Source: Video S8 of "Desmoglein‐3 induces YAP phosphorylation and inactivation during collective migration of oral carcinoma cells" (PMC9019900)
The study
The authors profile the Hippo-YAP pathway in human oral keratinocyte and oral squamous cell carcinoma lines, and test how YAP and the desmosomal cadherin DSG3 relate to each other and to cell migration.

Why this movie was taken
It is one of a pair filmed alongside each other. This one shows H413 cells (buccal carcinoma line) stably transduced with a retroviral construct for full-length, Myc-tagged human DSG3 (hDsg3.myc); the partner movie, Video S7, shows the empty-vector control (Vect Ct). Cells were seeded sparsely overnight and treated with mitomycin C (3 µg/ml, 3 h), intended to exclude effects of proliferation. Single panel, greyscale transmitted-light images without a fluorescent marker, 10× objective. One image every 20 min, stated as 15 h in total (the file has 50 frames, which would be slightly longer); played at 8 frames per second. No clock or scale bar is visible in the frames supplied.

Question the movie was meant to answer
How do sparsely plated cells with extra DSG3 move over time, for comparison with vector control cells?

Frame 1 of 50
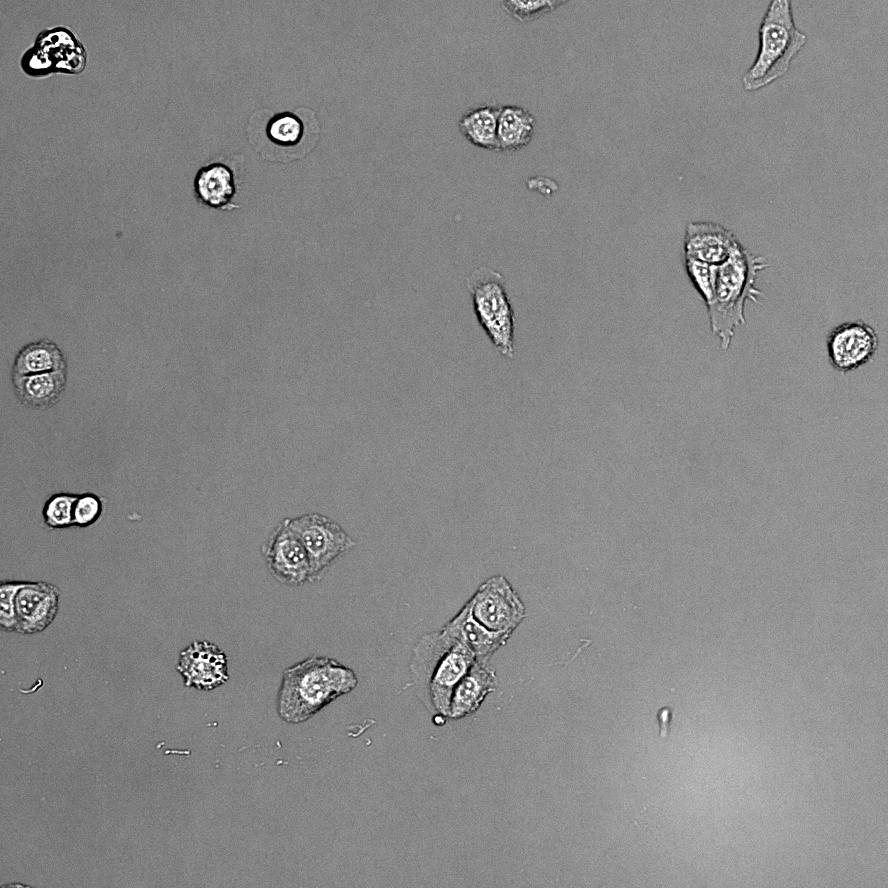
These H413 carcinoma cells come from buccal epithelium, whose cells normally hold together through desmosomes, where DSG3 binds partners on neighbouring cells and connects through plakoglobin and plakophilins to desmoplakin and keratin. DSG3 outside junctions has also been linked in other work to Src (PMC2997060), Rac1 (PMC4022105) and ezrin signalling, so extra DSG3 could either strengthen cohesion or promote the actin-driven protrusion that cells crawl with. Sparse plating leaves open substrate to explore, and mitomycin C crosslinks DNA to limit division, so changes in position should mostly reflect movement. DSG3 itself is not visible here.

The cells have attached, but unevenly. Several are already in pairs or groups of three or four with closely apposed borders; these may be sisters from before treatment or cells that met, and contact alone does not prove mature desmosomes. Some single cells look polarised, one with a thin lamella at one end and a tapered opposite end, another with a broad lamella beside its nucleus. The upper trio bears spiky projections, either filopodia or retraction fibres. Other cells have compact, rounded bodies; most are poorly spread, but one near the upper left is ringed by a wide, very thin lamella. One knobbly, vacuolated cell is probably damaged or dying. Strands on the substrate may be remnants left by moving cells, though one frame cannot show movement.

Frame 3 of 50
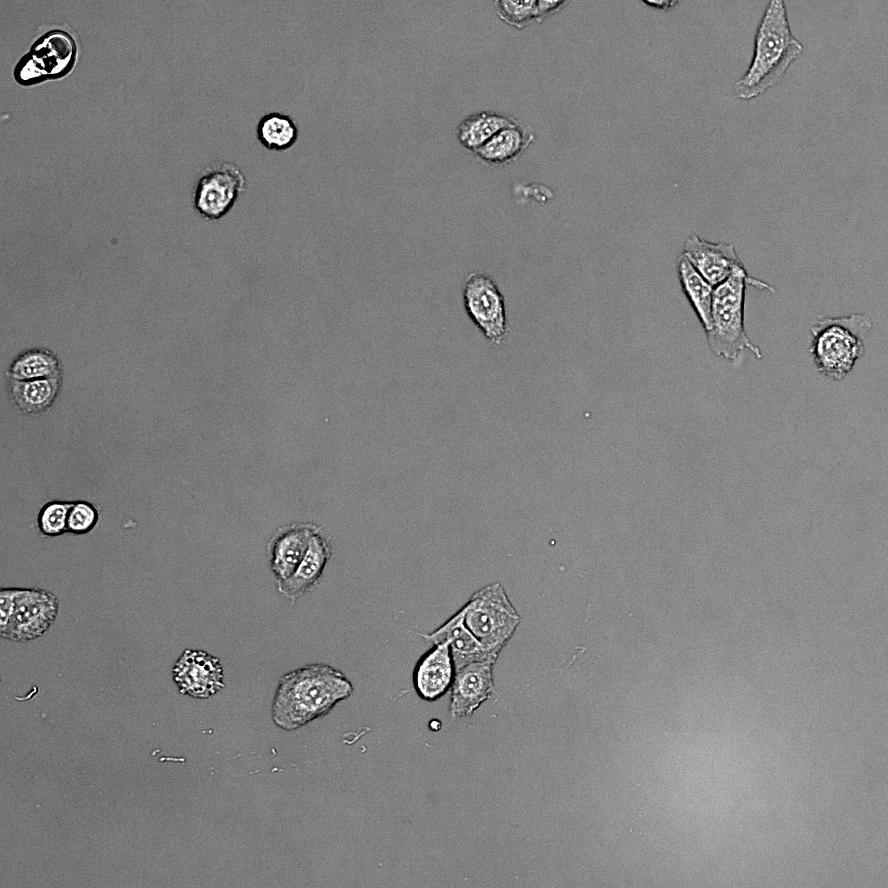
Over about 40 minutes, these cells remodel their edges and rearrange against each other more than they travel. In the lower group of four, the outer cell withdraws its broad lamella, leaves thin fibres at the old edge, then rounds into a teardrop joined to its neighbour by a narrow neck. A spread cell that rounds this fast while leaving fibres behind may be entering mitosis despite mitomycin C; actomyosin contraction with loss of substrate adhesion, without division, could look the same so far. The tether shows that contact persists, but not which junctions hold it.

Two pairs rotate clockwise without separating, the upper-centre one by nearly a quarter turn, so their cells generate traction while staying coupled. The elongated single cell pulls in its rear while its front holds, a small step forward. One compact cell at the right puts out a new lamella, whereas another near the upper left withdraws its thin skirt. The shared shift of cells and debris is stage drift. Without the control, none of this can be assigned to DSG3.

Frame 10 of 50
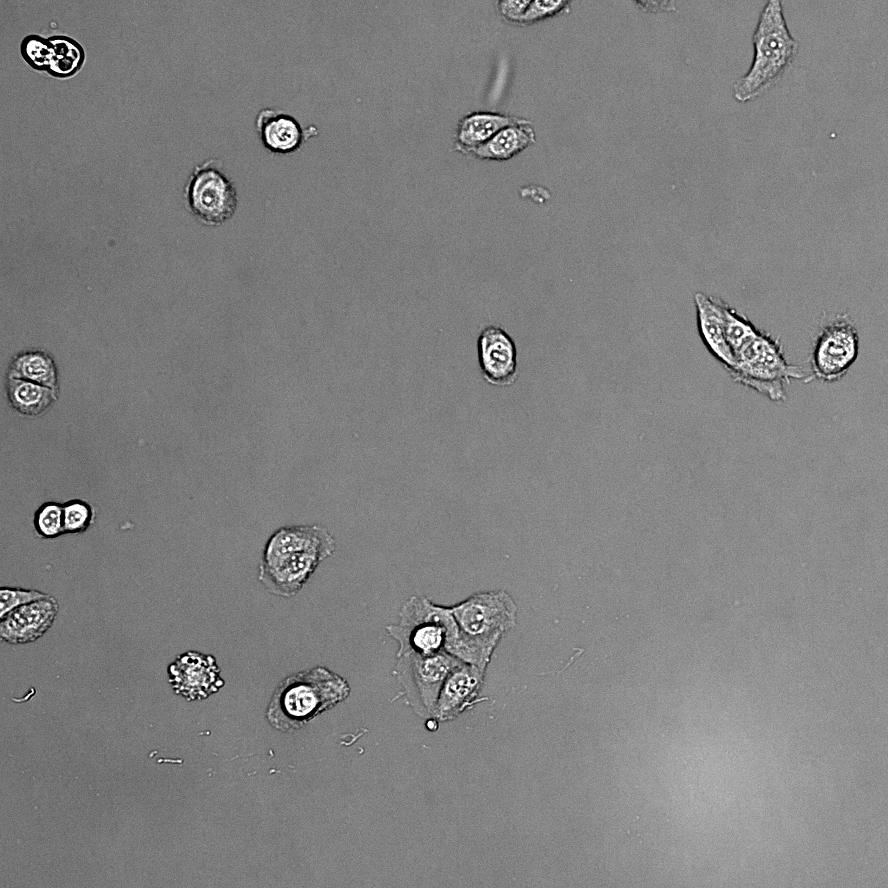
One carcinoma cell has completed division, so mitomycin C has not eliminated proliferation here. The teardrop cell in the lower group rounded fully, then within about 20 minutes split into two blebbing bodies. One daughter has flattened back among its neighbours while the other is still compact, so cell number alone cannot be read as migration or aggregation. Beside this group, a compact body rounds up within the outline of a cell that stays spread around it, and remains so for the last hour. It keeps nucleolus-like granules and does not cleave, so it is probably a second cell lying on or inside the first rather than a mitosis.

The upper trio migrates as a unit. Its cells line up into a narrow spindle, advance by about a cell diameter toward the lone cell at the right, and now extend thin processes that appear to reach it. Junctions probably transmit traction between them, though which ones is unknown. The central single cell inches forward as it rounds, then re-extends toward its former tail and ends well behind where it began: it reverses polarity rather than advancing. The upper-centre pair and the pair above the lower group each turn about half a revolution clockwise with little net travel, perhaps because their cells' traction forces largely cancel.

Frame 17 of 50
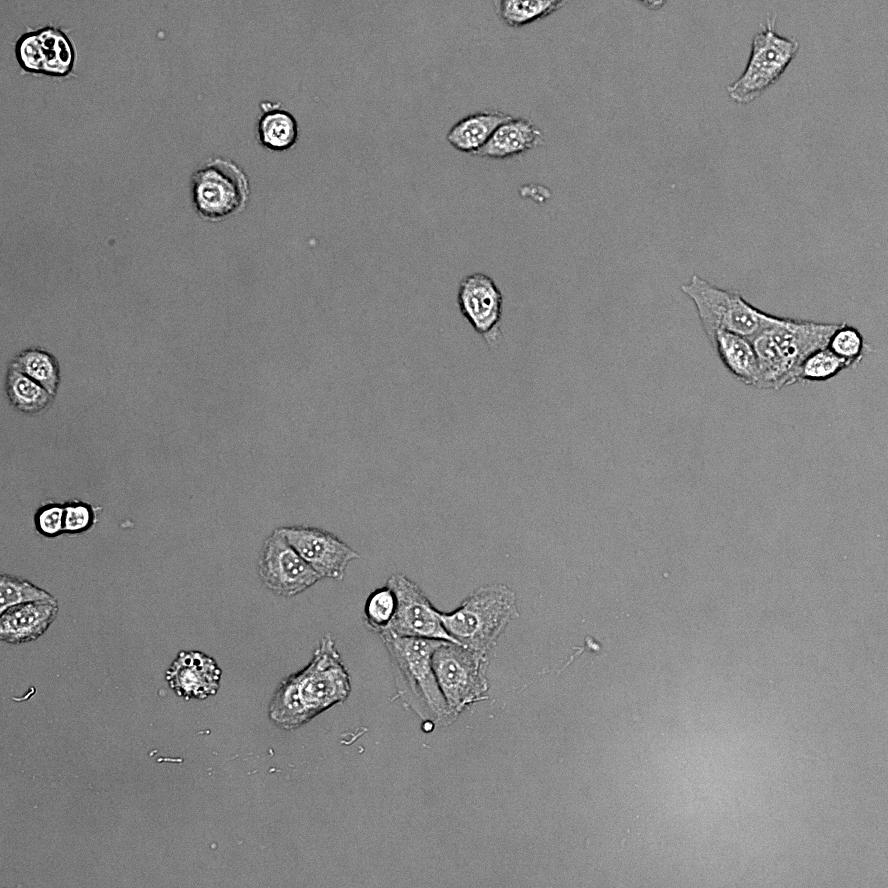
A second carcinoma cell divides, this time while attached to a neighbouring group, so the proliferation that escaped mitomycin C is not a single exception. The lone cell at the right rounds up against the trio within about 20 minutes of being touched, splits within another 60 to 80, and one daughter is already flattening. Either cells past S phase or a weak DNA-damage checkpoint could explain the escape. Contact survives rounding and cleavage, making a cluster of five, so one of those added cells came from division, not migration.

The trio now spreads instead of travelling. Its narrow spindle opens into a thin sheet, with one end anchored to the dividing cell and the opposite tip extending backward, probably through lamellipodial protrusion on several free edges. The upper-centre pair turns nearly half a revolution around an S-shaped border, whereas the pair above the lower group turns a further quarter or so, then stops and spreads. The central single cell reverses again and returns to about where it began, trailing a short tail. The rounded body beside the lower group flattens abruptly without cleaving and leaves two nuclei side by side, as expected if two overlapping cells are sliding apart; they put out a fan of spikes toward the group. In the lower group itself, the compact daughter shifts to the outer edge but remains rounded, so its respreading is slow.

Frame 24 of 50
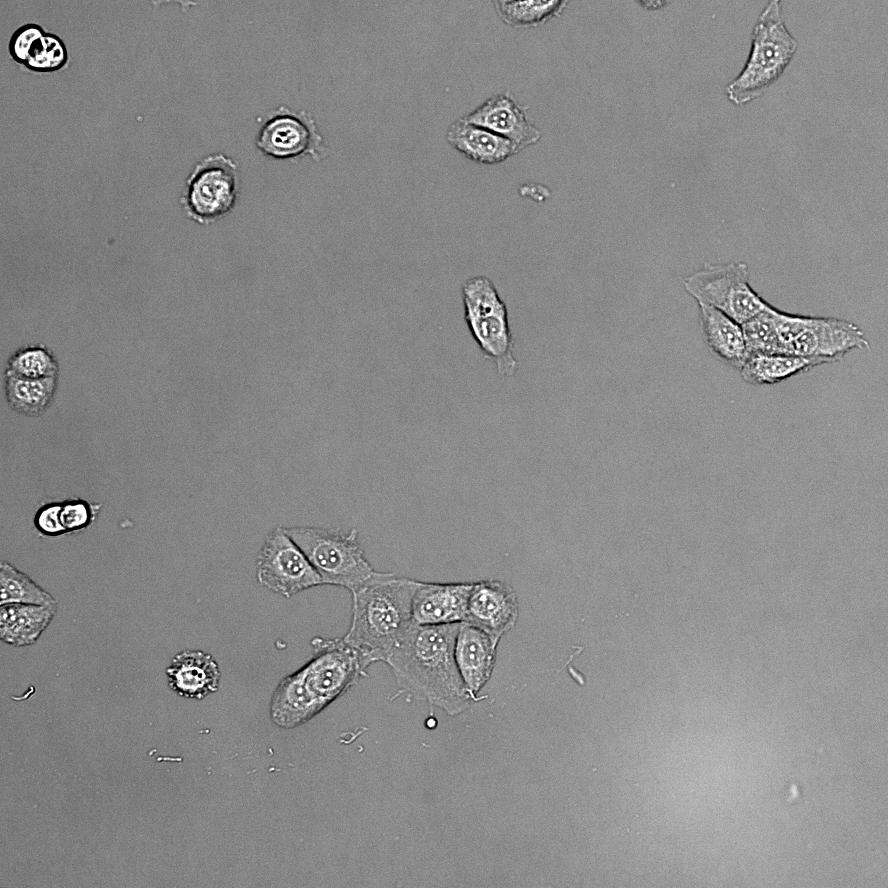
Three separate carcinoma cell groups join into one patch of about nine cells, and a new daughter cell forms the bridge. The slow daughter in the lower group flattens over 20 to 40 minutes, probably as integrin adhesions rebuild after mitosis. By about 100 minutes it has spread into a broad sheet. The pair above sends a process across the gap to meet it, and the two cells below widen their fan of spikes, then reach the sheet through long processes. Some spikes may be retraction fibres, but those that reach the sheet act like exploratory protrusions. They give way to a closer connection; cadherin adhesion is the likely start, but desmosomes cannot be identified. The patch therefore grew by both division and collision.

In the right cluster both daughters flatten, and one appears to slip between older cells, so contacts there remain rearrangeable. The upper-centre pair keeps turning in place, but only by about 65 degrees, less than half its earlier rate. The central single cell elongates at its tail end without net advance, so its back-and-forth movement has stalled.

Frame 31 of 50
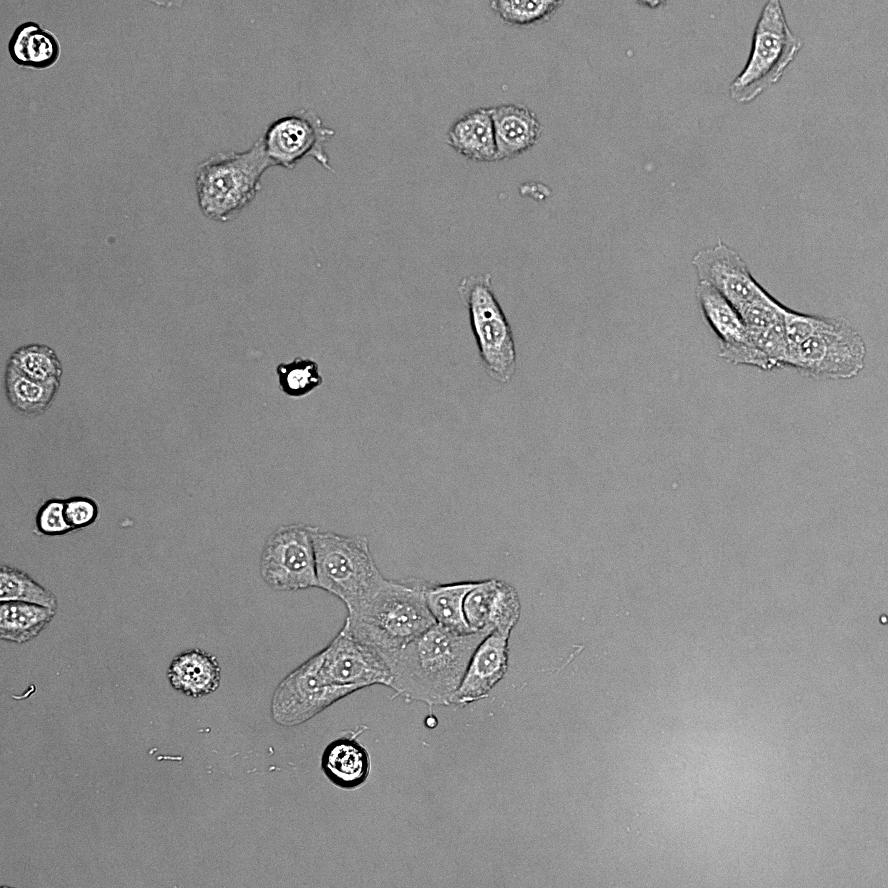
The carcinoma cells are now mostly consolidating contacts and gaining new ones, with little net travel. The two compact single cells at the upper left couple: one extends fine processes across the gap, a narrow bridge forms within about 40 minutes, and the bridge thickens as the other cell flattens toward it. Cadherin engagement with local Rac-driven spreading could explain this; DSG3's share is unknown.

The nine-cell patch stays put, and the lower pair's fine processes have become a broad junction. Its free edges between lobes are smooth concave arcs, probably contractile actin bundles under tension. The right cluster draws its cells closer and turns its pointed tip into a rounded lamella. The upper-centre pair still rotates, and the central single cell reshapes its ends without advancing.

Two bright, unspread bodies appear abruptly on bare substrate, so they probably settled from the medium and should not be counted as migrants.

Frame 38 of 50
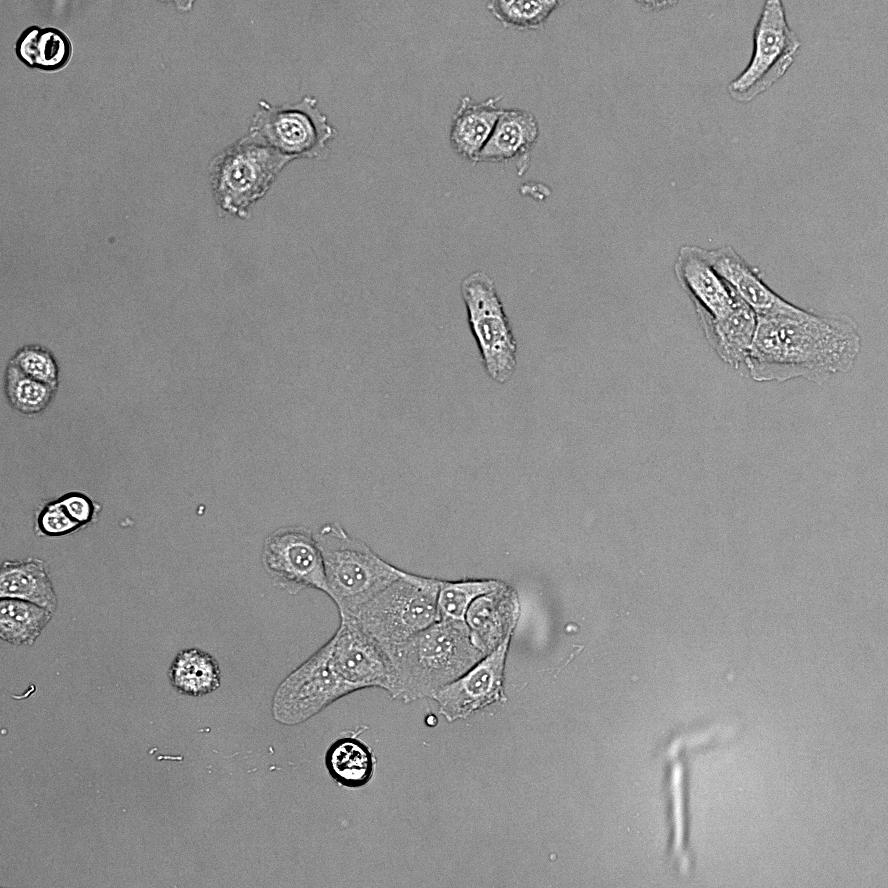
The carcinoma cells stay cohesive but remain mobile inside their groups: neighbours slide along one another while the groups hardly travel. In the right cluster, the lower flank cell glides along its neighbour for roughly 100 minutes until it lies beside it at the upper end, behind a thin new lamella. Contacts must therefore be released and remade during movement, probably by cadherin turnover coupled to protrusion on the free side.

In the nine-cell patch, the lower-right cell broadens from a narrow spindle into a spread cell with an active outer edge. The upper margin tightens into a long arc from a spiky corner, consistent with actomyosin tension between adhesive anchors. The upper-left pair draws closer and its bridge becomes a broad contact, while the upper-centre pair turns clockwise by only about 40 degrees, pausing at first, so its rotation keeps slowing. The central single cell blunts at both ends without advancing, so it lacks a clear front.

No division is evident. A knobbly body vanishes between frames, supporting loose attachment rather than migration.

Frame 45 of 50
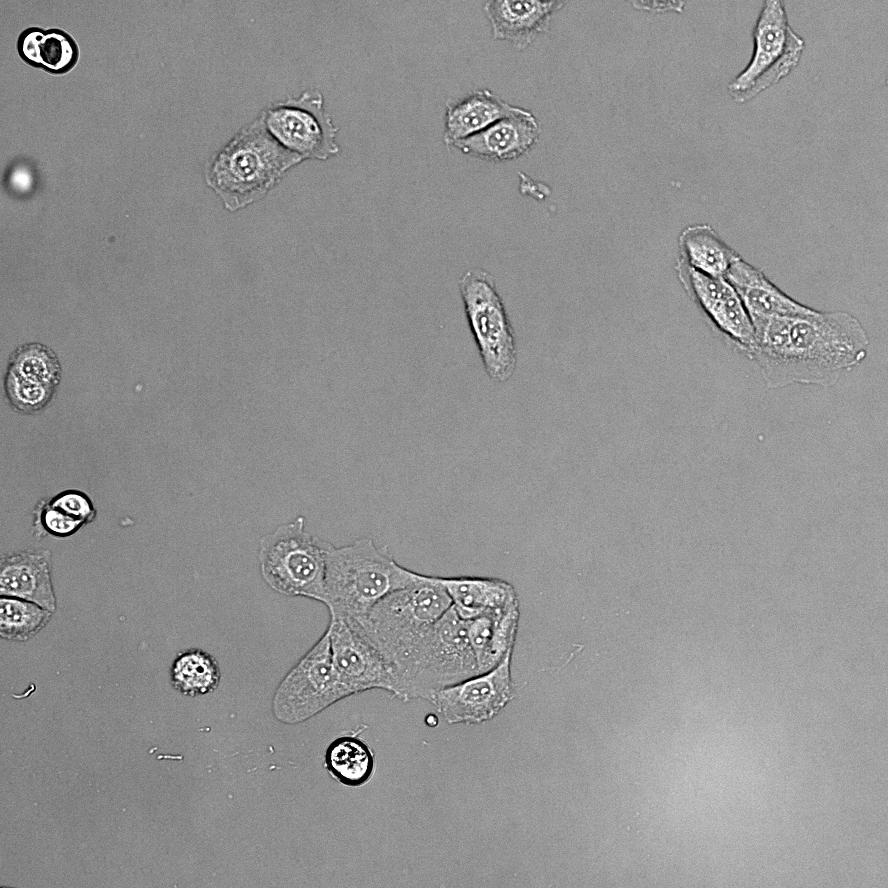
The carcinoma cells keep exchanging places inside their groups without breaking them up, so cohesion here permits movement rather than freezing it. In the right cluster, one cell slides up to cap the tip while the cell below follows. The follower narrows from a broad, spread form into a spindle, pulling in its lower lamella late in the interval and briefly leaving a pointed remnant. Two nuclei lie within its outline, so it may be two overlapping cells, or one binucleate cell. Actomyosin contraction and rear-adhesion release probably drive the narrowing, with contacts remade as the cells slip.

In the nine-cell patch, two small cells at the right end change from side by side to one above the other, while the patch outline barely alters: intercellular motion that tracking the group's edge would miss. The upper-centre pair turns clockwise by about 35 degrees, no faster than in the previous interval, so its slowing persists. The upper-left pair's rounder cell flattens and its border lengthens, supporting consolidation. The central single cell remains stalled, and no new division is evident. DSG3's contribution still requires the control.

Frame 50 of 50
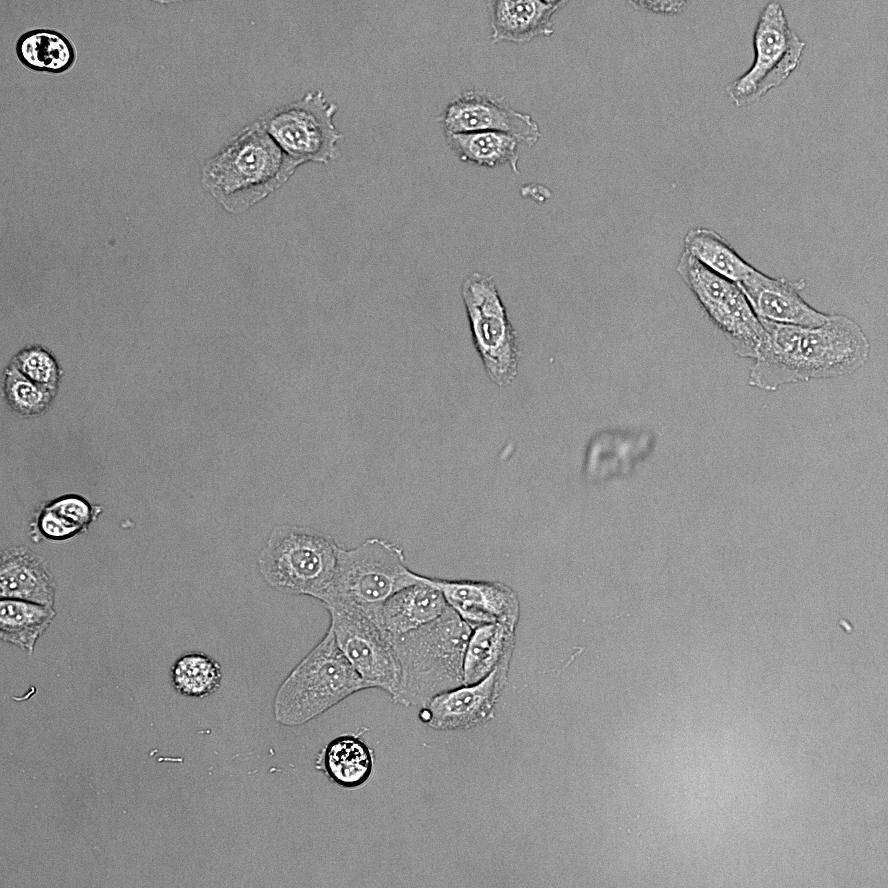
The carcinoma cells finish the movie as they have mostly behaved: coupled and active at their edges, with little group travel. In the right cluster, the cap cell stretches into a spindle along its neighbour, while the cell beside it widens again after its earlier narrowing. The lowest cell's lamella advances and withdraws more than once, so protrusion and retraction roughly balance.

In the nine-cell patch, the lower-right cell draws in its free edge and lies along the patch border. One upper-left cell loses its spike as the next spreads a new lamella outward, probably a local shift of actin assembly. The upper-centre pair turns clockwise by about another 30 degrees, mainly in the last 40 minutes, leaving a thin tail, so its now slow rotation comes in bursts. The central single cell remains stalled.

No division is evident. Blurred bodies that appear late are probably floating. Whether extra DSG3 favours this combination of cohesion and mobility requires the vector control.

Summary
These H413 carcinoma cells stay coupled while actin-driven protrusion and actomyosin contraction, probable from their edge behaviour, keep reshaping and sliding them. By 3 h (frame 10), a trio has moved about a cell diameter and reached a lone cell, while one lower-group cell has divided. The touched cell divides within the cluster by about 5 h 20 min (frame 17), so mitomycin C did not eliminate proliferation.

By 7 h 40 min (frame 24), lower groups and a spreading daughter form a patch of about nine cells. Two upper-left cells join by about 10 h (frame 31), and their contact broadens. Thereafter the groups hold position, but neighbours exchange places in the right cluster and patch through 14 h 40 min (frame 45). The central single cell shuttles back and forth until about frame 19, then stalls and spreads, ending near its start at about 16 h 20 min by frame count. Cadherin turnover probably permits the slippage; desmosomes and DSG3 are not visible.

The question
Sparse cells in this DSG3-overexpressing population mostly move locally: they extend and retract lamellae, rotate as pairs and slide within groups, with little sustained travel. The trio's early advance (frames 1–10) is the clearest collective migration, but the cluster later spreads back over its starting area (frames 24–50). Contacts persist once made, as in the lower patch (frames 24–50) and upper-left pair (frames 31–50).

The vector-control movie also shows divisions, in the first hour, and lamella cycling. There a pair detaches from its strand (frames 9–10), and two sisters repeatedly pull apart and rejoin; neither is matched here. One field each, starting with different group sizes, cannot establish a DSG3 effect; that needs drift-corrected, replicated tracks. In A431 cells, extra DSG3 increased protrusion without an obvious change in single-cell migration (PMC4022105).

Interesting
Pairs rotate in place. The upper-centre pair makes about one and three-quarter turns, always clockwise, slowing from about 75 degrees per hour (frames 1–17) to about 16 (frames 31–50). The pair above the lower group turns most of a revolution, then stops as it spreads (frame 14). Another pair only rocks, as does a control pair. Opposed traction through a persistent junction could explain it; unconfined T84 epithelial clusters also rotate (PMC9943890). The rotation is clear, its cause uncertain. Traction microscopy, with cadherin knockdown or Rac inhibition, would test it.

A cell may sit on or inside another. A body rounds within a still-spread outline (frames 7–12), then flattens into two nuclei with no cleavage seen; a border between them shows later. Overlap seems likelier than a missed division. Entotic inner cells can leave their host alive (PMC7563411), but transmitted light cannot tell inside from on top; a membrane marker with confocal stacks would.

Cells swap neighbours inside a patch with a stable outline (frames 38–50). Its contacts may be remodelled while tension holds the margin. Rearrangement is fairly certain, the mechanism a guess. Live desmoplakin and E-cadherin imaging, plus laser cuts of marginal arcs, would test it.

